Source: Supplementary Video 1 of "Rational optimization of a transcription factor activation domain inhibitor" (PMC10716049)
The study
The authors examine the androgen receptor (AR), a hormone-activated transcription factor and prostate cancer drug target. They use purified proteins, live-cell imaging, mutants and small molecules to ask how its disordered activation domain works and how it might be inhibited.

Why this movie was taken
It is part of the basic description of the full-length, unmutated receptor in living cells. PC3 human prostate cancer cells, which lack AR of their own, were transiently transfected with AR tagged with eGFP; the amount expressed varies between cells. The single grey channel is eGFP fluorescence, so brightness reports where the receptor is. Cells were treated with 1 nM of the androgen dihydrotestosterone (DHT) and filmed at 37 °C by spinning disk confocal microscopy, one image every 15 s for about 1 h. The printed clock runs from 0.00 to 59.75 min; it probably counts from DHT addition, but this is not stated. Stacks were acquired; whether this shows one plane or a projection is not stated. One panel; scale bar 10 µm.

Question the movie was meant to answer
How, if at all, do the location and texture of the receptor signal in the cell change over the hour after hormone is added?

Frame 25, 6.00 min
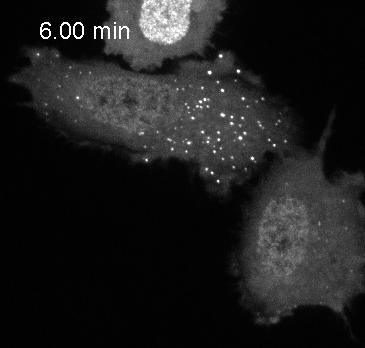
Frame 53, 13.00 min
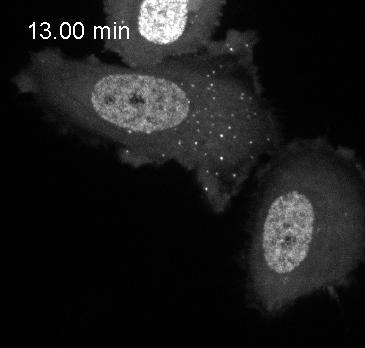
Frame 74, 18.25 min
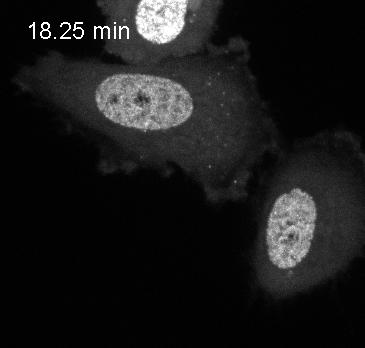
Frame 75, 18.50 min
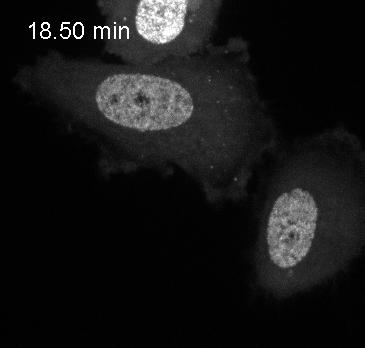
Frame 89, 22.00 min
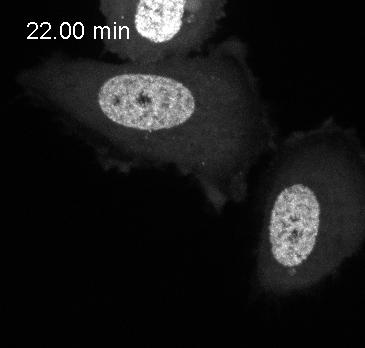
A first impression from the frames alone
AR forms round foci in the cytoplasm, but the same cell's nucleus forms none even at a higher diffuse concentration. Seen: dozens of round AR-eGFP foci form in the cytoplasm while the nucleus is still dimmer than the cytoplasm. At about 5 min the two compartments have similar diffuse signal, and only the cytoplasm has round foci. The nucleus later becomes at least twice as bright as the cytoplasm and shows only a fine mottle. Inference: if the cytoplasmic foci are concentration-driven condensates, the nucleus must suppress growth into large foci. Chromatin binding, many small nucleation sites, RNA, or a different chaperone or coactivator environment could do this. The cell may therefore have two assembly regimes for one protein, with the cytoplasm as the permissive one.

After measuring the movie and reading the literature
Receptor droplets form outside, not inside, one nucleus
After hormone is added, the androgen receptor briefly gathers into bright round droplets in the cytoplasm of 2 of 4 normal-receptor cells examined, while their nuclei, at equal and later higher receptor signal, show a fine mottle and at most an occasional spot; the paper already suggests that chromatin limits droplet growth.

The experiments that would decide the mechanism cannot be run here: there is no DNA-binding mutant that enters the nucleus, no chromatin label and no measure of free receptor. What can be settled is what the movie shows.

When hormone arrives, receptor starts moving from cytoplasm to nucleus. In the elongated cell the cytoplasm fills with bright round foci and the nucleus does not. At 4.25-5.00 min the two compartments have equal diffuse signal (ratio 0.99-1.09). The cytoplasm then has spots of median strength 58, while the strongest nuclear point is 14.8. Pasting real foci into the nucleus shows they would have been seen: 100% recovered at frames 21-29, falling to 73% at 30 min.

The nucleus is mottled, not smooth. The mottle repeats from frame to frame, reaches most of its relative contrast by 4 min and then grows roughly with the amount of receptor. That fits binding to chromatin, or clusters too small to resolve; this link is inference. The paper's STED gives nuclear clusters of median 178 nm.

The contrast is clear in 2 of 4 wild-type cells. In the Video 3 cell at 4 min, nucleus and cytoplasm are 72 and 70, with 1 nuclear maximum against 67 cytoplasmic; per area 1.0 against 4.5. One minute earlier, however, a single spot in that nuclear outline was as strong as the best cytoplasmic focus, and densities were equal. It could lie above or below the nucleus. The lower-right cell does not show the contrast, and the top cell has no cytoplasmic foci. The delta-NLS nucleus stays too dim to test.

The reader's premise of one concentration threshold is weak. The top cell's cytoplasm is as bright as or brighter than the focus-forming one, yet has none. Nuclear brightness also mixes free and bound receptor, so active suppression is not shown.

The paper already has the core. It shows this field, draws transient cytosolic condensates and says lack of chromatin interaction lets cytosolic condensates grow, which its authors call presumed in review. Fig. 3 measures only the cytosolic droplets. A Ciona repressor forms larger, fusing droplets when it cannot bind DNA, supporting the principle. For AR, DNA-binding mutants are reported to lack nuclear foci, which argues against a simple chromatin brake.

Verdict: a real contrast in some cells, ordinary in light of the source paper. What remains is a matched-signal measurement and a caution that brightness alone does not predict foci.

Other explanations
1. Something other than total AR decides where foci form (activation state, chaperone release, import speed, cell state). For: top-cell cytoplasm passes from 107 to 63 grey levels with no maximum above DoG 18, across the range in which the elongated cell (77 to 56) has up to 25; lower-right cell at 66 to 50 has 0-3, weaker. Against: cell thickness and focal height uncontrolled; top cell's receptor already nuclear at time 0. About 0.25. It also removes the need for an actively suppressing nucleus.
2. The mottle is the same condensate, smaller and denser (the reader's refuting outcome). Compatible with the STED clusters and not excluded at this resolution; overlaps with the best explanation.
3. Vesicles or misfolded aggregates. Against: foci dissolve as import proceeds; delta-NLS condensates fuse and recover (94% mobile, half-time 2.3 s). That FRAP was not on wild type. About 0.05.
4. Detection artefact. Against: injection recovers 100% at frames 21-29; less secure late. About 0.03.
5. Nuclear RNA, solvent or cofactors rather than chromatin: untested. About 0.17.

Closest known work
Nearest: PMC10716049 (source; opened): transient cytosolic condensates, small nuclear clusters, chromatin said to limit growth. Left as new: only the matched-signal measurement within one cell, and the mismatch between cytoplasms.
PMC7946874 (opened, passages): Ciona Hes.a puncta fuse little owing to DNA; DNA-binding mutants form larger, fusing droplets. Same principle with a mutant test; different factor, and both states in the nucleus.
PMC11506798 (AR review; opened, passages): AR nuclear foci need DNA binding; R585K lacks them. Same receptor; runs against the reader's prediction.
PMC7268505 (GR; opened, passages): GR foci need initial chromatin interaction; fly nuclei lack foci at similar expression. No cytoplasmic comparison in the passages read.
PMC12254321, PMC8613291 (not opened, abstracts only): chromatin modulates nuclear condensate dynamics.

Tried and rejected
First registration call failed on a software argument and was redone. Ellipse outline drifts after frame 60, so intensity segmentation was used from frame 41. A top-cell box overlapped the printed clock and gave false spots; replaced. Automatic centre finding in the delta-NLS movie wandered into cytoplasm; segmented values used instead. Video 3 box medians of a check straddled the nuclear edge; replaced by disks and an outer cytoplasmic region. Autocorrelation width did not separate the mottle from diffuse cytoplasm and is not evidence. Lower-right cell tested as a second example and did not show the contrast: at 8.5 min its nucleus has 6 weak maxima (5.9 per 1,000 px, mottle) and its cytoplasm 2 (0.5). Global brightness dip at frames 75-76 lies outside the key interval.

